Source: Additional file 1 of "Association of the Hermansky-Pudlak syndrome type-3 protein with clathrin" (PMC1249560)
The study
Hermansky-Pudlak syndrome type 3 is a disorder of lysosome-related organelles caused by mutations in HPS3, a protein of unknown function with a predicted clathrin-binding motif. The authors use human melanocytes and fibroblasts to ask whether HPS3 associates with clathrin, and where it sits in the cell.

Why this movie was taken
It is the live-imaging part of the study. A primary skin fibroblast from a patient lacking HPS3 (HPS3 null) expresses wild-type HPS3 fused to GFP (green), about 16 h after electroporation. Lysotracker Red (red) marks acidic vesicles. The cell was held at 20°C for 2 h to block traffic out of the trans-Golgi, given the dye for 10 min, then put in pre-warmed medium and filmed at 37°C on a confocal microscope. Single panel, two colours merged; it is an enlarged inset of a larger field, not the whole cell. Frame interval, duration and scale are not given; no clock or scale bar is visible in the first and last frames.

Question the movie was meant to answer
After the temperature block is released, how do the GFP-HPS3 and Lysotracker signals move, and what is their relation to each other over time?

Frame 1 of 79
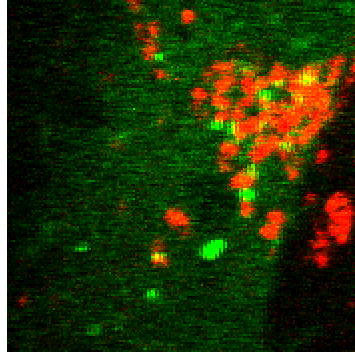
The patient fibroblast lacks its own HPS3, so the GFP fusion is its only source of the normal protein. Other work places HPS3 with HPS5 and HPS6 in BLOC-2 (PMC6280653), a complex that helps direct membrane cargo toward lysosome-related organelles; clathrin builds coats at the trans-Golgi, endosomes and plasma membrane. Lysotracker, a weak base, becomes trapped in acidic late endosomes and lysosomes, which motors carry along microtubules. Holding cells at 20°C makes cargo pile up in the trans-Golgi, and rewarming releases it; the experiment asks whether HPS3-bearing structures then travel with acidic vesicles or separately.

At the start, the acidic vesicles are crowded into a dense cluster against the cell's border, with a few scattered outward. It may surround the Golgi and microtubule-organizing centre, but nothing here marks those or the nucleus. Much HPS3 is diffuse, as expected for a cytosolic pool, while the rest forms discrete puncta. Inside the cluster several puncta overlap acidic signal almost fully, most brightly at its far corner, though crowding can superimpose separate compartments. At its edge and farther out most only abut, one lying between two acidic vesicles, while one outlying punctum largely overlaps its vesicle. The large, bright HPS3 body standing apart could be clustered membranes or an overexpression aggregate. Acidic vesicles beyond the GFP boundary probably belong to an untransfected neighbour. One frame cannot distinguish attachment from chance proximity.

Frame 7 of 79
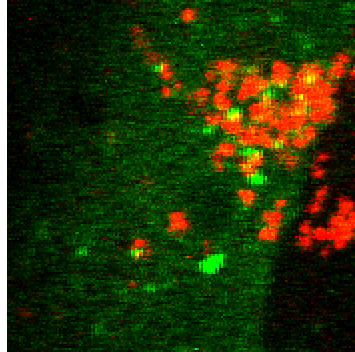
The acidic vesicles are mobile, and several HPS3 puncta keep company with them, which strengthens attachment over chance proximity. The clearest case is a peripheral pair that shifts outward together while the HPS3 spot moves from one side of its vesicle to the other, as if two tethered compartments were rolling or HPS3 marked one domain of a vesicle. Along the opposite arm, another punctum travels toward the cluster beside acidic vesicles.

Contacts are also selective. The punctum sandwiched between two vesicles below the cluster stays against the inner one as it draws inward and loses the outer one. HPS3 at the cluster's edge resolves into two spots, one now overlapping an acidic vesicle. A small acidic vesicle apparently leaves the cluster without visible HPS3 and reaches an outlying pair.

Motors on microtubules probably drive these moves. Acidic vesicles in the GFP-negative neighbour, presumably also HPS3-null, rearrange too, so their motility does not appear to require HPS3. The large HPS3 body only drifts.

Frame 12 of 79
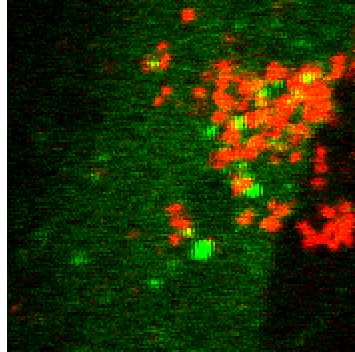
HPS3 appears to travel with an acidic vesicle through a sudden run. The peripheral pair barely moves for several frames, then vanishes from its site as an HPS3 punctum and a small acidic vesicle appear beside the stationary acidic vesicle farther in. The transfer takes one frame interval, so identity is inferred, but co-arrival favours physical linkage over chance proximity. This long-pause, rapid-run pattern suggests motor transport on microtubules; the punctum could be a tethered carrier or an HPS3-rich domain of the vesicle.

Next to the cluster, the bright punctum and its acidic partner shift outward together, and a fainter HPS3 spot keeps to the vesicle's inner face, so the vesicle may hold two HPS3 contacts or domains. In the opposite arm, acidic vesicles gather around a nearly stationary HPS3 punctum, possibly docking there. HPS3 is not on every mobile vesicle: a small acidic one, without visible HPS3, seems to cross the cytoplasm to join another. The large HPS3 body holds still, then steps inward by about two-thirds of its own diameter in the last interval, toward the newly formed group.

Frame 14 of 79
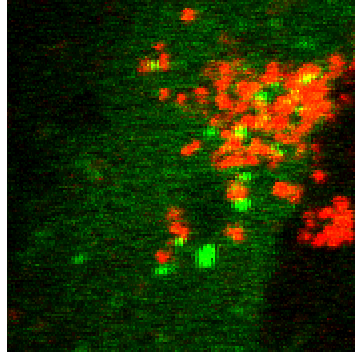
An HPS3 compartment and an acidic vesicle make a new contact. A lone HPS3 punctum farther out moves inward and largely stops; a small acidic vesicle then leaves the end of the nearby group and comes to rest against it. The group's own HPS3 punctum stays with the remaining vesicles. Separate approaches suggest that these two were distinct compartments that met, perhaps through tethering on shared microtubules. Abutment does not show fusion, and crossing paths remain possible.

Below the cluster, the bright HPS3 punctum swings from the side of its acidic partner to its outer face as both shift outward. The fainter spot follows on the inner face, so both HPS3 signals keep company with this vesicle.

Other acidic vesicles move without visible HPS3: an elongated one suddenly appears outside the cluster, and a pair near the cell edge shifts inward. HPS3 puncta thus keep company with only some moving acidic vesicles.

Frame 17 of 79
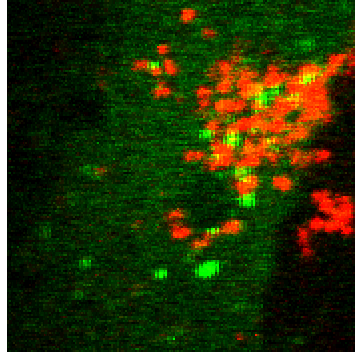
The acidic vesicles are exchanging HPS3 partners, so their contacts look reversible. In the arm below the cluster, the group's HPS3 punctum leaves its vesicles, passes beside the large HPS3 body and reaches a separate acidic vesicle nearer the cell edge. The small acidic vesicle apparently follows, ending on the punctum's other side and forming an acidic–HPS3–acidic chain. The lone HPS3 punctum it had just met stays put, so that contact was brief and may have been only a passing encounter.

The aligned chain suggests a shared microtubule, though brushing past the large body leaves the moving punctum's identity slightly uncertain. This body itself elongates and shifts outward.

By contrast, the vesicle just below the cluster moves back inward with HPS3 on both faces, keeping the same order through its reversal. This favours a firmer attachment there. In the GFP-negative neighbour, acidic vesicles also string out in a file, consistent with track-guided movement without HPS3-GFP.

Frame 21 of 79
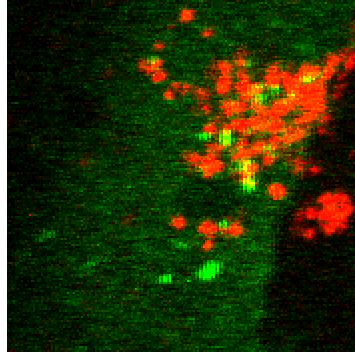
The HPS3 punctum in the arm below the cluster again changes partners, supporting reversible contacts. It separates from the inner acidic vesicle of its chain while staying beside the outer group. A different vesicle then splits from the nearby outer pair and moves up against it, restoring an acidic–HPS3–acidic arrangement, while the small vesicle that had followed it is left to one side. Brief, repeated docking is probable, but nothing here shows cargo transfer.

The doubly marked vesicle below the cluster pauses, then jumps inward with both HPS3 domains, which now overlap it more. The three may have compacted or rotated along the optical axis, so overlap alone does not establish fusion. A nearby acidic vesicle without visible HPS3 shifts the opposite way, consistent with individually regulated motors.

Other acidic vesicles form a file between the cluster and the outlying HPS3-bearing group, suggesting a shared track. The lone HPS3 punctum remains unpaired, and the neighbour's file draws back into a rounded mass without HPS3-GFP.

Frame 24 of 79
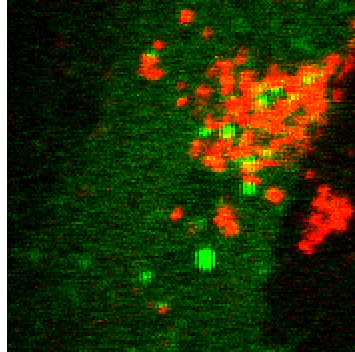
The HPS3 punctum in the arm below the cluster leaves its acidic–HPS3–acidic chain, further evidence that these contacts are reversible. It moves inward off both vesicles, then touches the edge of the same group as the vesicles bunch together, and is no longer visible there once they form a compact body. In that same frame, a small HPS3-positive acidic structure appears farther out, beyond the large HPS3 body. The punctum may have run there with a small vesicle, but a structure entering the focal plane is equally plausible.

Below the cluster, the HPS3–acidic–HPS3 trio opens out again, with the outer HPS3 domain clearly separate. Its earlier overlap therefore probably reflected compaction or rotation, not fusion. The outlying group also keeps its HPS3 spot while its acidic vesicles rearrange.

The large HPS3 body rounds up and shifts slightly inward, so it is deformable or turning. The neighbour's acidic mass extends again without HPS3-GFP.

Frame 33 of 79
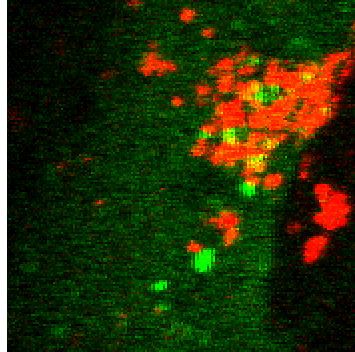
HPS3's contacts with acidic vesicles now differ in lifetime. Below the cluster, the HPS3–acidic–HPS3 trio keeps its order and barely moves throughout the interval, favouring a lasting attachment. The inner HPS3 domain increasingly overlaps acidic signal, and a nearby acidic vesicle draws inward to rest beside the trio.

Farther out, small, faint acidic structures pass close to the lone HPS3 punctum for several frames, then leave it unpaired again, so this looks like another brief encounter. The large HPS3 body and a small acidic vesicle close on each other: within one interval the body steps inward by over half its diameter and the two touch. They part slightly, then touch again by the last frames as the body stretches and rounds up. They could be docking or simply neighbours.

Another acidic vesicle apparently leaves the file beside the cluster and joins the outlying group, whose HPS3 spot is no longer distinct; release, masking or a focal shift could explain that.

In the GFP-negative neighbour, the acidic mass stretches, narrows and separates into two, probably as clustered vesicles are pulled apart. This rearrangement occurs without detectable HPS3-GFP.

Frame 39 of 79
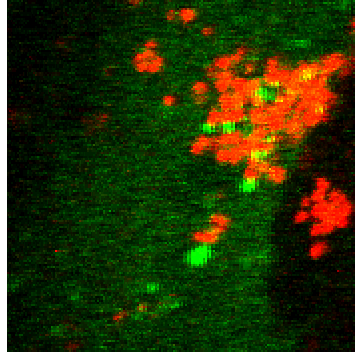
Contacts around the large HPS3 body are still turning over, while the trio below the cluster stays together. The small acidic vesicle beside the large body leaves within one frame interval, so that contact looks passing. It probably joins the nearby acidic group, whose vesicles then line up in a file ending beside the same body, as if sharing a microtubule. Another small acidic vesicle, without distinct HPS3, shows briefly between this group and the cluster, then disappears, either merging into the cluster's signal or leaving focus.

The trio's outer HPS3 domain remains on its vesicle as the assembly draws slightly inward. At the cluster's edge, two HPS3 spots become more distinct as acidic signal shifts off them, favouring abutting compartments over one shared membrane. Farther out, the lone punctum dims and drifts, while a faint acidic structure nearby carries some HPS3.

In the neighbour, the two acidic masses rejoin before a small vesicle separates again, so the earlier split was temporary. Clustering and dispersal there still need no HPS3-GFP.

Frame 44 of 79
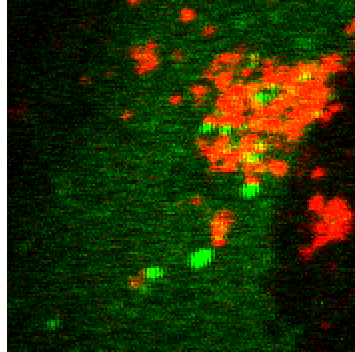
HPS3 and acidic signal appear to stay together through a reversal of direction, so their association can outlast a passing encounter. Beyond the large HPS3 body, the lone punctum moves outward for two frames beside a small, partly HPS3-positive acidic structure, then turns back and runs inward with acidic material trailing it. A tethered pair hauled by alternating microtubule motors would explain this, although which faint acidic vesicle follows is uncertain. The punctum also brightens, through HPS3 recruitment, compaction or better focus. A second acidic vesicle first heads outward and is lost.

The trio below the cluster keeps its order as its outer HPS3 domain shifts slightly outward. The acidic file beside the large body swings and backs away, loosening that contact.

In the opposite arm, a small acidic vesicle without visible HPS3 leaves the side of a larger one and advances steadily toward the cluster, so such transport appears not to require an HPS3 punctum. In the GFP-negative neighbour, the acidic mass rounds up, then extends toward its satellite vesicle.

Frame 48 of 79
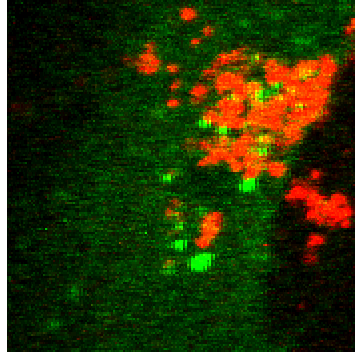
HPS3 now moves both into and out of the region around the acidic cluster. The inward-running punctum brushes past the large HPS3 body, then swings up its inner side and stops. A small, partly HPS3-positive acidic structure stretches out behind it, then halts beyond it. The pair thus survives the run but separates at its end, as a flexible tether or two compartments on one microtubule would allow. Another faint acidic structure now lies ahead.

A new punctum apparently emerges from the cluster: HPS3 overlaps acidic vesicles at its edge, then appears just outside, then farther out with only faint acidic signal beside it. Release of Golgi-derived cargo is possible, but the site also holds endosomes, and nothing here marks the Golgi.

The trio's outer HPS3 stays put against its vesicle, drawing slightly inward. In the GFP-negative neighbour, the acidic mass breaks into separate vesicles, then reforms with an arm toward the cell boundary and a detached satellite, again without HPS3-GFP.

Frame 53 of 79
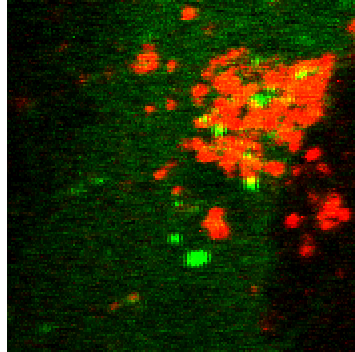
Two HPS3 structures now head outward, with different relations to acidic signal. The punctum that emerged from the cluster makes a quick move and then creeps toward the cell periphery. It loses its faint acidic companion, dims and ends as two weak spots, suggesting a stretching or dividing carrier, though HPS3 loss or a focal shift could also dim it. An acidic vesicle then leaves the cluster and stops near the site the punctum vacated, perhaps on the same microtubule, but without distinct HPS3.

The small, partly HPS3-positive acidic structure leaves the bright punctum near the large HPS3 body and travels outward. Its HPS3 and acidic signals stay together, and a faint acidic vesicle joins it. This favours HPS3 on, or tightly tethered to, that compartment.

The acidic file swings against the punctum left behind for about two frames, then withdraws and compacts: another reversible contact. The trio persists, but its outer HPS3 increasingly overlaps the vesicle, through closer apposition or rotation. The neighbour's acidic mass disperses again without HPS3-GFP.

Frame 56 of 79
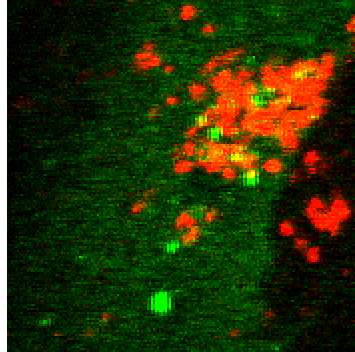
The large HPS3 body makes by far its longest run yet. It holds still for two frames while the acidic group splits and two of its vesicles press up against it; within one interval it then jumps outward past the bright punctum, by about two and a half of its own diameters, and rounds up, without distinct acidic signal. Motor-driven transport or sudden release of a tether could explain this, and a mobile membrane cluster now seems likelier than an inert aggregate, though aggregates can also be carried. The acidic vesicles do not follow but shift sideways toward the bright punctum, which creeps outward.

Farther out, the weak HPS3 pair from the cluster becomes one brighter spot, then dims as it moves outward, so my suggestion of a dividing carrier now looks doubtful. An elongated acidic vesicle also advances outward without distinct HPS3. The small acidic pair beyond the large body travels outward together as its HPS3 signal weakens, which could mean HPS3 loss or a focal shift.

The trio's outer HPS3 keeps its place. In the neighbour, acidic satellites form a file without HPS3-GFP.

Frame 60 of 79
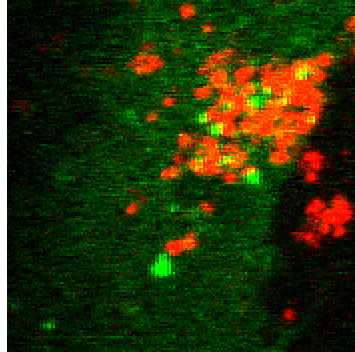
The large HPS3 body turns back part of the way, which favours bidirectional motor transport over simple release of a tether. It barely moves for one frame, jumps inward within one interval by about half its outward run, then creeps; it does not retrace its path. Meanwhile acidic vesicles press against the bright HPS3 punctum and the two shift outward together, so the punctum ends up between them and the large body. By the last frame it is no longer separate: the large body has a peak facing the acidic pair, as if the two HPS3 structures had docked or coalesced. Close apposition would look the same, so membrane fusion is unproven.

Without distinct HPS3, the elongated acidic vesicle continues outward, then returns inward in a single interval; such reversals therefore do not require a visible HPS3 punctum. The weakly HPS3-positive acidic pair farther out draws into one body and is lost, probably by leaving focus, while a separate, unpaired HPS3 punctum near the periphery hardly moves.

The trio loosens: its outer HPS3 stays on a small acidic vesicle, but a gap opens between that vesicle and the inner HPS3 patch, which stays with other acidic vesicles. In the neighbour, the acidic file breaks up and the mass compacts without HPS3-GFP.

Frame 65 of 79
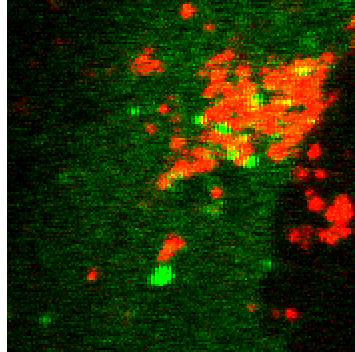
The large HPS3 body no longer shows the peak left by the bright punctum. It shifts outward, rounds up and creeps back without any separate punctum reappearing, so coalescence or tight docking now looks more likely than brief contact. The acidic pair is less firmly attached: a gap opens as the body moves out, then the pair swings end-on and touches it again.

At the cluster's edge, the acidic group draws out into a file while an HPS3 spot moves outward with it over several frames, suggesting an HPS3-rich domain or tethered carrier. The trio's outer HPS3 and its vesicle shift inward together, and the inner HPS3 patch, apart from them at first, comes up against the vesicle again. The two patches therefore probably sit on separate compartments. A small acidic vesicle nearby also edges inward with faint HPS3 on its outer side.

Another acidic vesicle runs outward past the large body in repeated steps without distinct HPS3, and the neighbour's mass fragments without HPS3-GFP. Conversely, an HPS3 punctum sharpens beyond the cluster without acidic overlap, through recruitment or entry into focus. Each signal can therefore occur and move without the other.

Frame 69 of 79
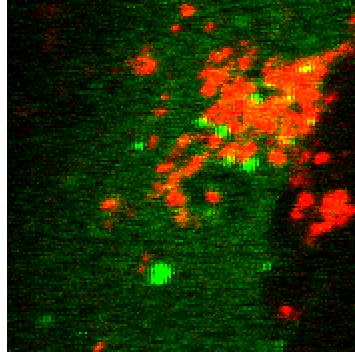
The acidic pair leaves the large HPS3 body, so that contact too was reversible. The pair backs away, stretches, separates into two vesicles as it runs inward over successive frames, and by the last frame adjoins the acidic file extending from the cluster. The HPS3 body barely moves, so the pair was probably pulled off by its own minus-end motor. Faint acidic structures then appear beside the body, another likely passing contact.

The file's outer end breaks off as an acidic vesicle with partly overlapping HPS3, moves outward over two intervals and stops with that signal still present. This favours HPS3 on, or tightly tethered to, that vesicle. The punctum beyond the cluster waits, then jumps to settle beside a slower acidic vesicle without merging.

The former trio draws up to the cluster as a gap opens between it and the departing file. Its two HPS3 patches now lie side by side on the outer face of the acidic vesicles; rotation could explain this, but so could two separate HPS3 compartments docked on neighbouring vesicles. In the neighbour, the acidic mass briefly forms a ring, then separates, again without HPS3-GFP.

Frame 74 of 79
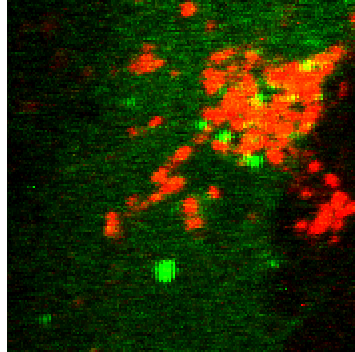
HPS3 keeps and changes acidic partners at the same time. The vesicle released from the file moves outward again, then pauses and edges back, elongating while it keeps weak HPS3 overlap. Behind it the file pulls taut, shortens, then stretches almost back to it, as expected for motors hauling vesicles along a shared microtubule.

The acidic pair that had just reached the file comes away from it again, so its halt there was brief. A faint HPS3 structure beside the pair draws in, overlaps it most clearly for one frame, then weakens. Brief docking or recruitment could explain this, but rotation or a focal shift could too.

The punctum that had settled beside an acidic vesicle stays about three frames, then disappears from the site while acidic vesicles remain. A fainter HPS3 spot appears farther away, perhaps the same carrier, so that contact was also reversible.

Below the cluster, the acidic vesicles carrying the two HPS3 patches retract against it, and the patches, still on the outer face, merge into one. The faint acidic structures leave the large HPS3 body, confirming a passing contact.

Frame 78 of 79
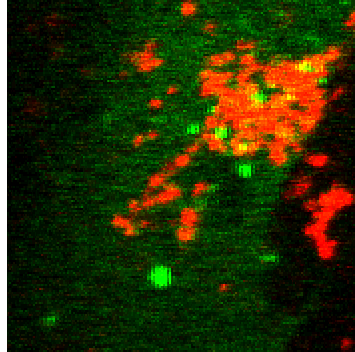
An HPS3 compartment leaves the acidic vesicles below the cluster, ending a contact that had lasted since the movie began. Its patch still touches a vesicle at first, then the brighter part moves outward over three successive intervals and a gap opens, with no acidic signal following. A smaller HPS3 patch stays overlapping the acidic vesicles. This punctum can be followed frame by frame as the trio's outer spot, although the vesicle it touches may have changed in the crowd. The contact was therefore prolonged but reversible, and the spot was probably a separate, tethered compartment, not a domain of the vesicle. A second HPS3 spot also backs off the cluster's edge, while its neighbour stays overlapping acidic signal, and deeper in the cluster HPS3 spots keep their places.

In the arm, the vesicle released from the file turns back toward it and elongates, its HPS3 overlap now less distinct. A faint HPS3 structure changes sides around a small vesicle nearby. Another small acidic vesicle runs steadily outward without distinct HPS3, and the neighbour's mass stretches into a curved chain without HPS3-GFP. The large HPS3 body only creeps outward.

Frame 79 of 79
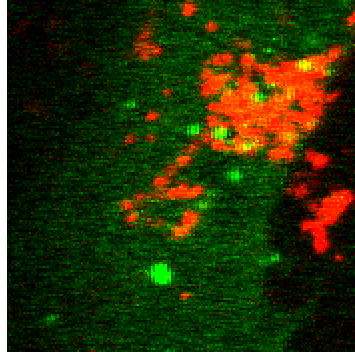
The HPS3 compartment that left the vesicle below the cluster stays free: it moves farther away, now partly sideways, and no acidic vesicle follows. It also dims, through HPS3 loss or a focal shift. The smaller HPS3 patch left behind still overlaps acidic signal, and the two spots at the cluster's edge hold their places, one overlapping and one apart.

In the arm, the acidic vesicle nearest the file's end appears to divide into two small bodies, probably neighbours pulled apart, while others bunch together behind it. A small acidic vesicle apparently makes a long run past the outer side of the nearly still large HPS3 body without distinct HPS3. The neighbour's chain shortens and has a detached satellite, without HPS3-GFP.

Overall, this movie shows outlying HPS3 compartments and acidic vesicles meeting, sometimes travelling together, and separating, which fits transient tethering better than one shared compartment. Inside the cluster, HPS3 has overlapped acidic signal since the first frame, so lasting association or simple crowding remains possible there. The movie shows neither cargo transfer nor clathrin binding.

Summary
HPS3, known from other work as part of the cargo-sorting complex BLOC-2, appears here as a diffuse pool plus discrete puncta. Acidic late endosomes and lysosomes form a persistent cluster against the cell border, perhaps around the Golgi, with outlying vesicles that pause, run and reverse, probably on microtubules. No clock is shown, so times are frame numbers.

At frame 1 several puncta abut acidic vesicles, while others inside the cluster overlap acidic signal; two of these, at the cluster's far corner and in a pocket within it, stay overlapping or touching it in all 79 frames. Through frames 7–24, HPS3 in the arm below the cluster changes acidic partners repeatedly. An HPS3 punctum beneath the cluster stays against acidic vesicles until about frame 75, then separates; a second HPS3 patch near it parts from its vesicle around frame 60 and returns by 65. An HPS3 punctum and a partly acidic structure appear to reverse together near frame 42. A large HPS3 body runs outward by about two and a half of its diameters between frames 55 and 56, then returns about half that distance by 60, and a bright punctum ceases to be separate from it. Acidic vesicles form files and disperse throughout, while the main cluster persists.

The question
Partly answered. Both signals move in both directions, and outlying HPS3 puncta meet acidic vesicles, sometimes travel with them, then separate. Frames 7, 12 and 44 best support joint movement; frames 17–24 and 75–79 show separation. Outside the cluster the signals mostly abut, which suggests neighbouring compartments in transient contact; inside it many overlap, which could mean HPS3 on acidic vesicles or only crowding. Outside its dense part, HPS3 puncta lie close to acidic signal only modestly more often than displaced positions of similar local crowding (42% against 34%, counting the same puncta repeatedly). Many acidic vesicles move without visible HPS3. Identities across fast jumps are inferred, and chance crossing remains possible. Without a Golgi marker, unblocked control or timescale, this movie cannot show that releasing the block caused these movements, or that HPS3 binds clathrin.

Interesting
1. HPS3–acidic contacts last very differently: many in the outlying arms last a few frames, while several in and at the cluster last most or all of the movie. This could reflect regulated tethering, perhaps before cargo transfer, or merely the crowding of the cluster. Moderately sure, because the punctum can be followed but not always its vesicle. Faster volumetric imaging of photoactivatable HPS3, with randomized-track controls and a clathrin-binding mutant, would test it.

2. The large HPS3 body runs outward, then partly back on a different line, and a bright punctum apparently joins it (frames 55–65). It may be a motile membrane cluster; a transported overexpression aggregate is equally possible. Movement is clear, coalescence only probable. Correlative electron microscopy, photobleaching, nocodazole and near-endogenous expression would distinguish these.

3. In the GFP-negative neighbour, acidic vesicles repeatedly compact and disperse (frames 21, 65, 79). HPS3 therefore seems dispensable for this motility, though undetectably low expression is possible and one neighbour is a weak control. Fairly sure of the movement, unsure whether HPS3 changes its rate. Tracking many null, rescued and normal cells would tell.

